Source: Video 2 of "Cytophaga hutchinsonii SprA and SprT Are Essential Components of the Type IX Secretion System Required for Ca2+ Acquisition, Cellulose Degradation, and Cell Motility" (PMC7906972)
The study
The authors delete sprA (chu_0029) or sprT (chu_2709), whose products resemble type IX secretion proteins of Flavobacterium johnsoniae, and test protein secretion, ion uptake, cellulose use and cell movement. C. hutchinsonii is a cellulose-digesting bacterium that can glide over surfaces without flagella or type IV pili.

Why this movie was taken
It is one of three movies of individual cells on glass: wild type, sprA deletion and sprT deletion. By file number this should be the sprA deletion mutant; the file has no caption or strain label, so this is not certain. Cells grown on PY2T plates for about 4 days were suspended in buffer with 8 mM calcium chloride, put into a tunnel slide, left for 5 min and filmed at the glass cover slip on a 30°C stage. Phase contrast, one panel, no fluorescent marker. Frame interval and scale are not given.

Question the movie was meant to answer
Do individual cells of this strain attach to the glass, and do the attached cells move over it?

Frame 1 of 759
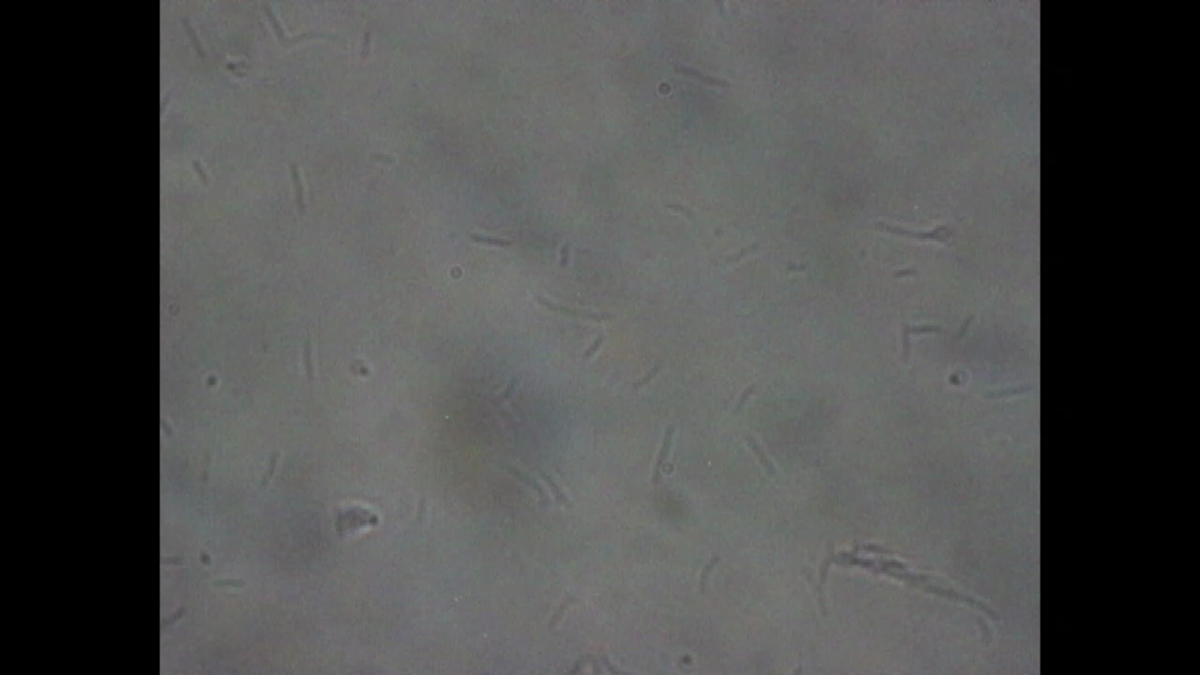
Slender rods of *Cytophaga hutchinsonii*, a Gram-negative cellulose digester, have come to lie at or near the cover slip. Gliding is best understood in its relative *Flavobacterium johnsoniae*: the type IX secretion system exports adhesins to the cell surface, and a proton-driven motor in the inner membrane carries them along the cell, so that an adhesin gripping the glass pushes the cell forward. SprA there forms the outer-membrane channel through which these proteins leave. If the *C. hutchinsonii* counterpart works alike, a cell without it would probably lack surface adhesins, and so both its grip and its traction. This is probably that mutant, so the test is whether cells hold the glass, and whether holders travel.

Dozens of cells are scattered mostly singly, many in near-sharp focus and lying flat, so the population has reached the surface region. Their lengths vary, and several curve gently, fitting a thin, flexible envelope. Some meet end to end at an angle, perhaps unseparated daughters, and one tangled bundle shows cells clinging to each other or to debris. Fainter rods probably lie slightly off the focal plane. Lying flat does not prove adhesion, since settled cells look the same; only fixed positions, drifting or Brownian jiggling, or travel along the long axis will distinguish them.

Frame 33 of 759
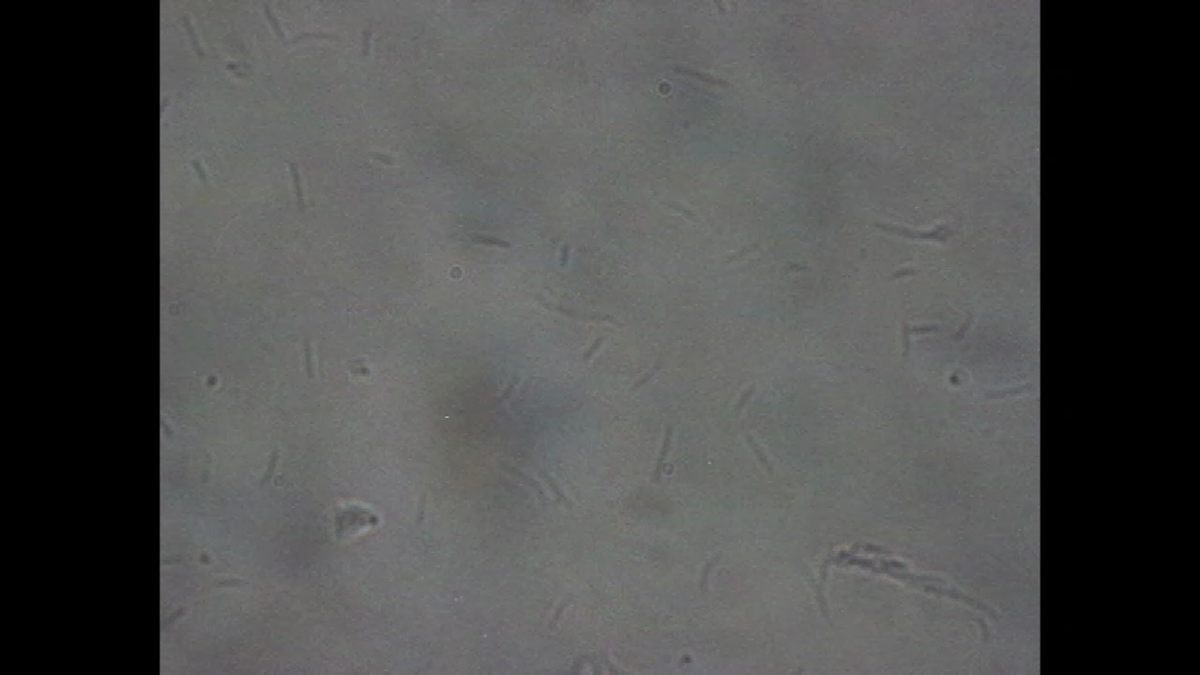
Most of the cells at the glass hold their places, and none glides: each recognisable rod keeps its position and angle, and none advances by a cell length. Single cells, the end-to-end pairs and the tangled bundle all stay put. The long curved cell changes outline slightly, but by too little to separate flexing from small focus changes.

Blurred shadows shift in the fluid behind them, probably out-of-focus cells or clumps drifting free. Against that, the steadiness of the rods favours at least some attachment to the glass over loose settling, though brief sampling in still fluid near a wall could look similar.

If this is the *sprA* mutant, the pattern fits cells that retain passive contact, perhaps through surface charge or polysaccharide helped by calcium, but lack working traction. That remains a guess: the interval is short and of unknown duration, and even gliding-competent cells can pause.

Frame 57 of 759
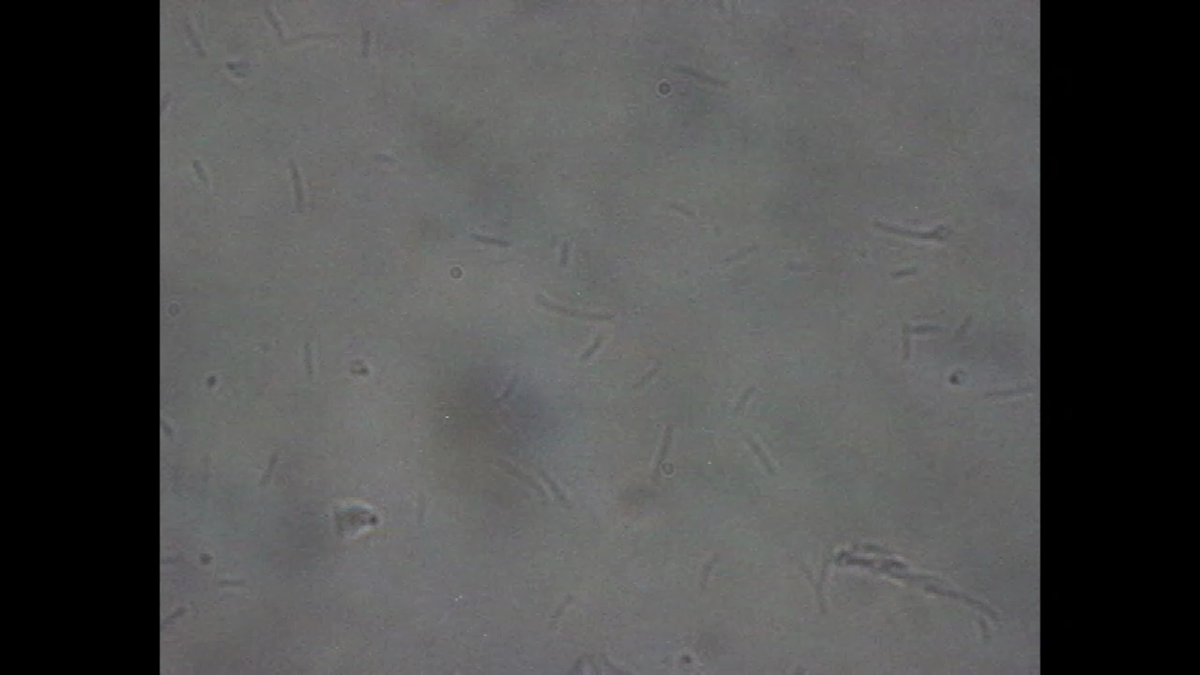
The cells remain in place, and still none glides: the isolated rods, the angled end-to-end pairs and the tangled bundle keep the same positions and orientations, with no advance along a long axis, pivoting or flipping. Slender rods loose in fluid should jiggle and turn by Brownian motion, so this continued hold by so many cells modestly strengthens the case for attachment, at least until longer stretches can be compared.

Loose material gives the contrast. A dark blurred body, probably a cell or clump off the focal plane, has left the end of the slanting rod where it began and is creeping toward the paired rods, while that rod stays behind. The largest blurred shadow does not move at all, so it is no guide to the fluid; it is something fixed, far out of focus. The small changes in outline of the long curved cell and other rods are no larger than the picture noise, so they are not evidence of bending or tilting.

If this is the *sprA* mutant, grip without traction remains plausible, but stillness alone cannot show whether adhesins are missing, the motor is idle, or cells are pausing.

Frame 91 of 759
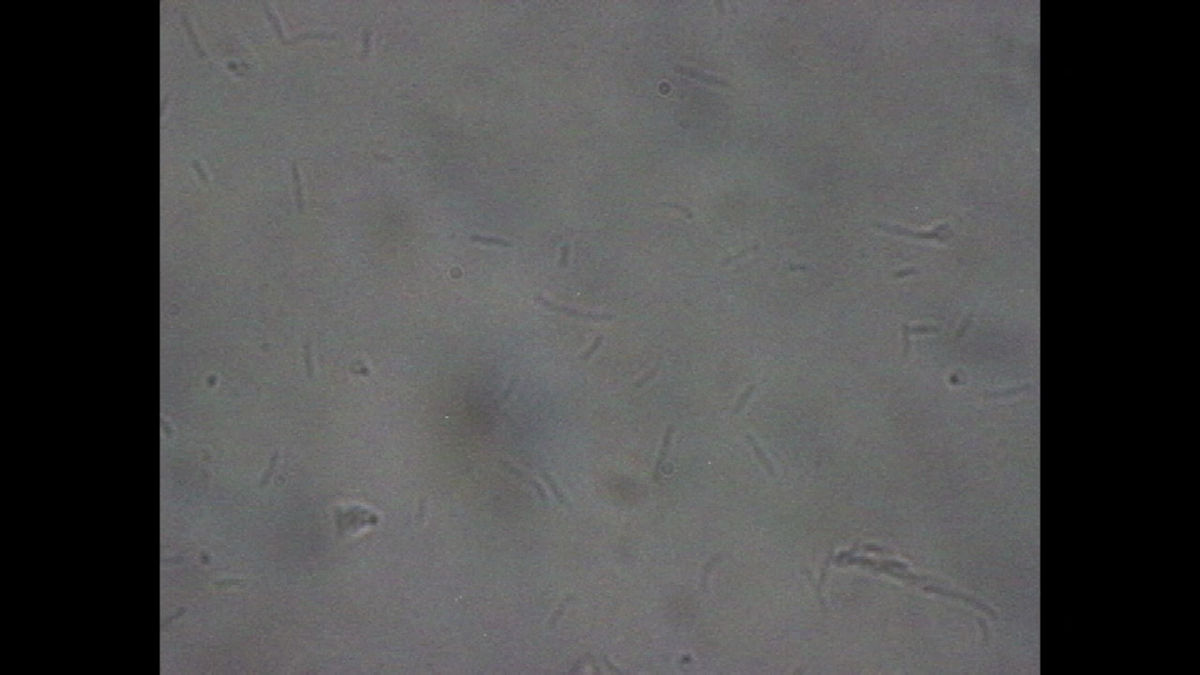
The rods go on holding the glass while material in the fluid drifts past, and this is the best evidence so far for attachment. Several blurred bodies, probably cells or clumps well off the focal plane, creep in roughly the same direction, which suggests a slow current; the clearest has now moved nearly two cell lengths from the slanting rod toward the paired rods since the start. The isolated rods, end-to-end pairs and tangled bundle do not follow it, nor does the largest shadow, which is fixed. Flow is slower close to a wall, however, so weak contact is not excluded.

Not everything loose is carried off. Beside the two-lobed clump near one of the angled pairs, a blurred body swings about without leaving, as a cell tethered by one end might. Such wobble is thus visible in this movie, yet none of the followed rods shows it, and none glides or reverses.

If this is the *sprA* mutant, holding without travel suggests that some passive grip survives without a working adhesin drive, though that is an inference; the movie cannot show which component is missing.

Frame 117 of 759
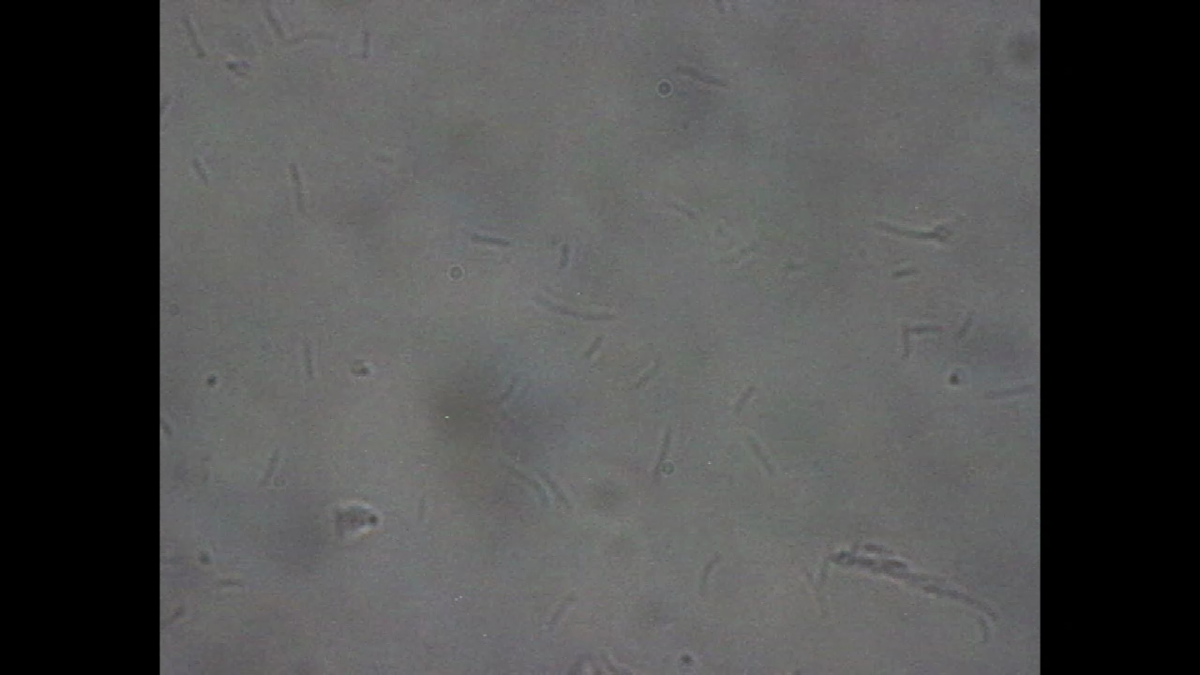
The cells keep their hold on the glass while the fluid above them goes on creeping past, and none glides. Another blurred body, probably a cell or clump well off the focal plane, has entered from the upstream side, and others have moved the same way as before, supporting the slow current inferred in the last note. The isolated rods, angled pairs and tangled bundle keep their positions and orientations, which modestly strengthens the case for attachment.

The grip looks even from cell to cell. No rod lastingly fades or sharpens, as it would if a loosely held end were lifting from or settling onto the glass; the small flickers in contrast are unconnected between cells and no larger than the picture noise.

If this is the *sprA* mutant, continued hold without travel still fits residual passive adhesion without effective traction. Stillness alone cannot show whether that adhesion is weakened.

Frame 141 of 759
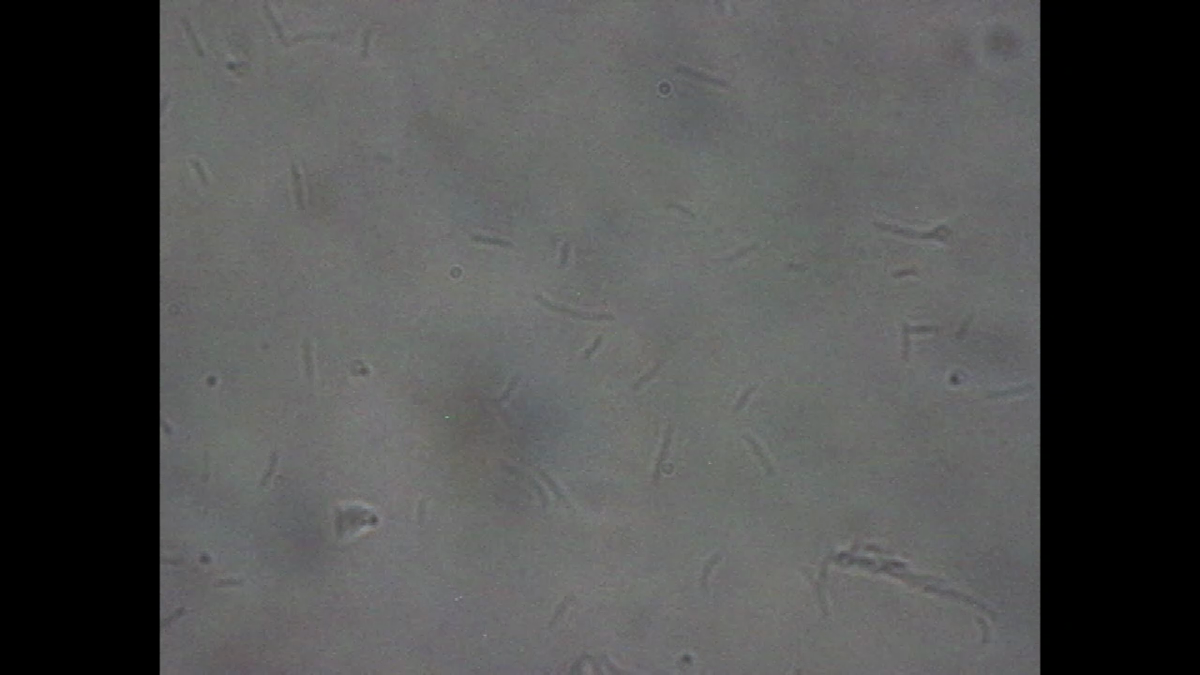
The cells still hold the glass without gliding. The isolated rods, the angled pairs and both ends of the long curved cell keep their places and angles, while the blurred body that had entered the fluid is carried on, with a fainter companion beside it, and the one from the slanting rod continues toward the paired rods. The tangled bundle also stays anchored, with its projecting cells in place. Continued hold beside moving fluid again favours attachment, although the current at the wall may be too weak to test its strength.

No rod tilts or swings measurably: contrast stays steady across the population, which also means the focal plane is not shifting, so these cells are probably held along much of their length rather than by one end.

If this is the *sprA* mutant, residual passive adhesion without effective traction remains the likeliest reading, but these frames add duration to it rather than a new test.

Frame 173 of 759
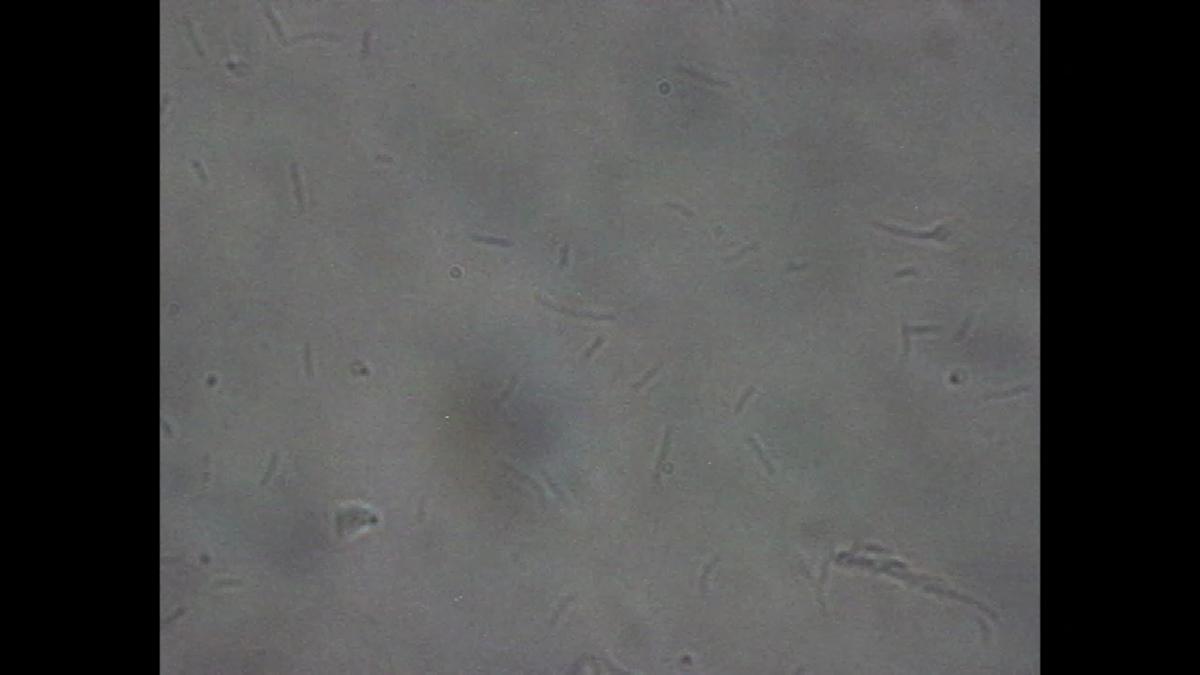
The attached cells still keep their grip without gliding. The straight rod, the short upright rod beside it, the long curved cell and the angled pairs keep their places and orientations, and the tangled bundle remains anchored. Meanwhile the dark blurred body in the fluid has drifted to the edge of the field and is no longer visible, and its fainter companion has shifted too. The fluid thus carries loose material away while the cells at the glass stay, which again supports attachment without measuring its strength.

No new cell joins the surface population and none leaves it during this interval; the same rods lie in the same places, with no lasting gain or loss of contrast.

If this is the *sprA* mutant, the lack of travel fits lost traction with some passive grip remaining; no cell yet starts moving, as one might expect if some were merely pausing.

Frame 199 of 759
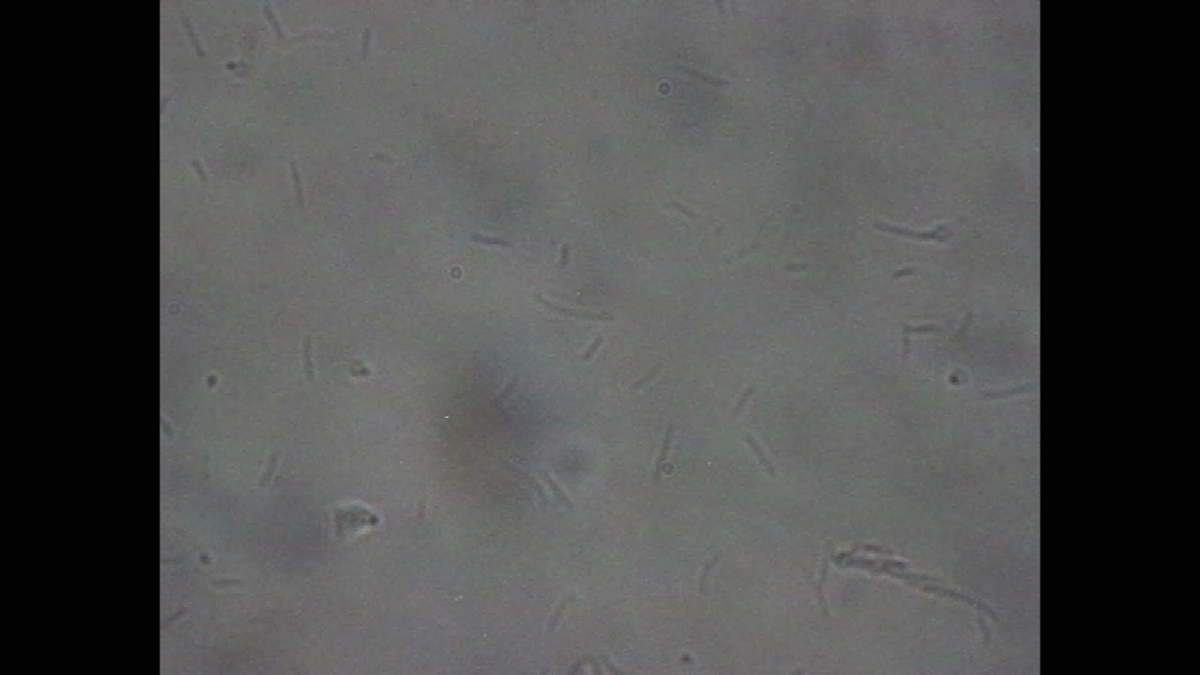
The cells keep their hold on the glass even where suspended material comes close, and none glides. The blurred body that has been creeping along from the slanting rod since the start now reaches the paired rods under the large blurred shadow. It looks rounder and more distinct here than a little earlier, so it is probably a tumbling cell or clump that also changes depth, but it keeps riding the current, advancing about half a cell length in this interval. The paired rods beside it keep their positions and angles, as do the long curved cell, the angled pairs and the tangled bundle. Loose material thus moves past while the rods stay, which again favours real attachment, although the body's height above them is unknown.

Whether this body will attach cannot yet be told. If this is the *sprA* mutant, its attached cells still show no sign of traction, and none changes its contrast lastingly.

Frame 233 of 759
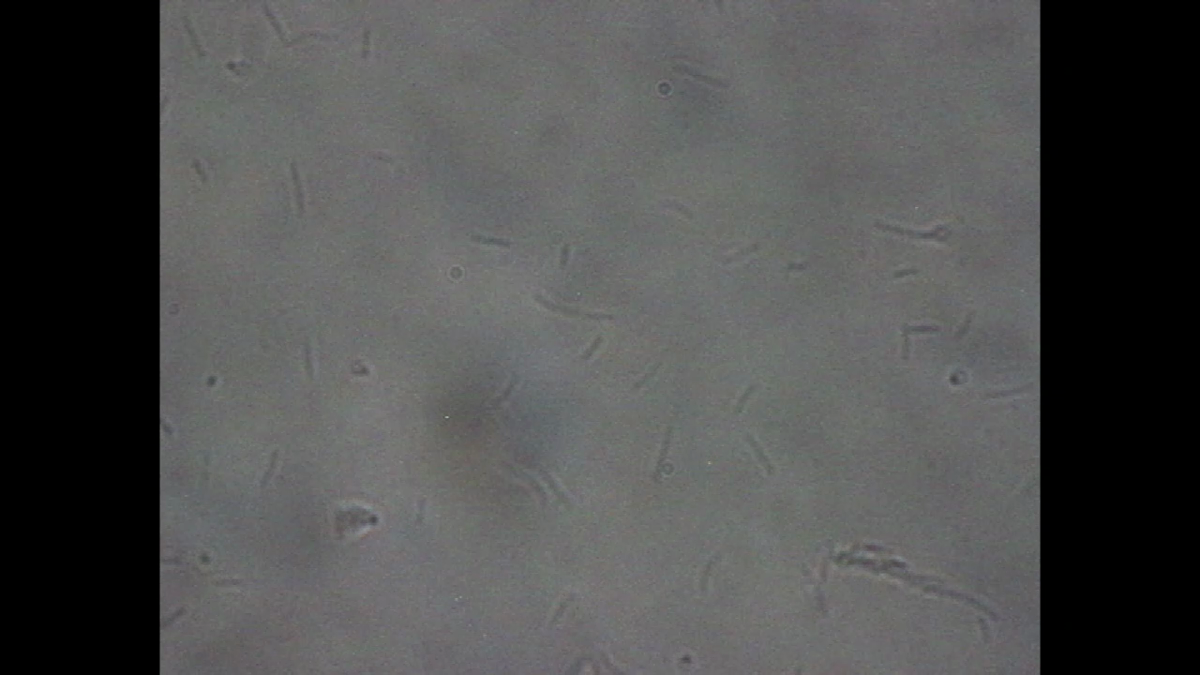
The small rounded body that had come close to the paired rods does not attach. It drifts past them into the large blurred shadow at much the pace it has kept since the start, losing its outline against that dark background and perhaps with a change of depth. The paired rods it passed keep their places and angles, as do the long curved cell and the angled pairs. A second loose body crosses the stem of the thin fork beside the bundle, darkening it for a moment, and the fork is unchanged once it has gone. Loose material passing while neighbouring cells stay again favours attachment, though the bodies' heights above the glass are unknown.

No followed cell glides. Rods that seem to show more or less of their length do so only briefly, where something blurred passes or within the picture noise, so this is neither movement nor tilting. If this is the *sprA* mutant, grip without traction still fits; a missing adhesin drive remains an inference.

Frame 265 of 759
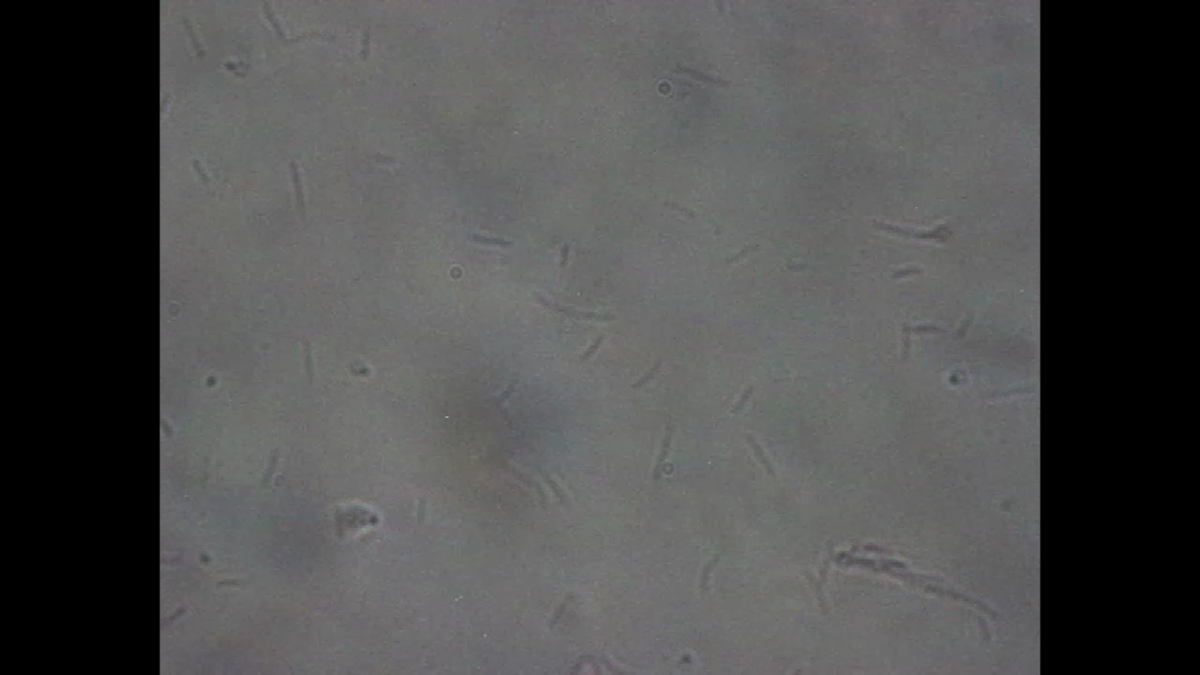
The cells still hold the glass without gliding: the straight rod, the short upright rod, the long curved cell and the angled pairs keep their positions and angles. Meanwhile a loose cell or clump has come in from the field edge to the open area above the trailing end of the bundle. It shows first as a blur and then as a small dark spot, as a rod seen nearly end-on would, and it is now close enough to the focal plane to be a candidate for landing, though nothing shows yet that it touches the glass.

Elsewhere another blurred body enters from the edge toward the angled pair, and the body that passed the paired rods moves on through the large fixed shadow, so suspended material keeps moving while the cells below it stay. The two thin rods forming a fork beside the bundle have the same angle and contact point as before and have not pivoted.

If this is the *sprA* mutant, passive grip without traction remains the likeliest reading. The lack of starts across so many cells makes coincidental pausing less attractive, but the unknown frame interval limits that argument.

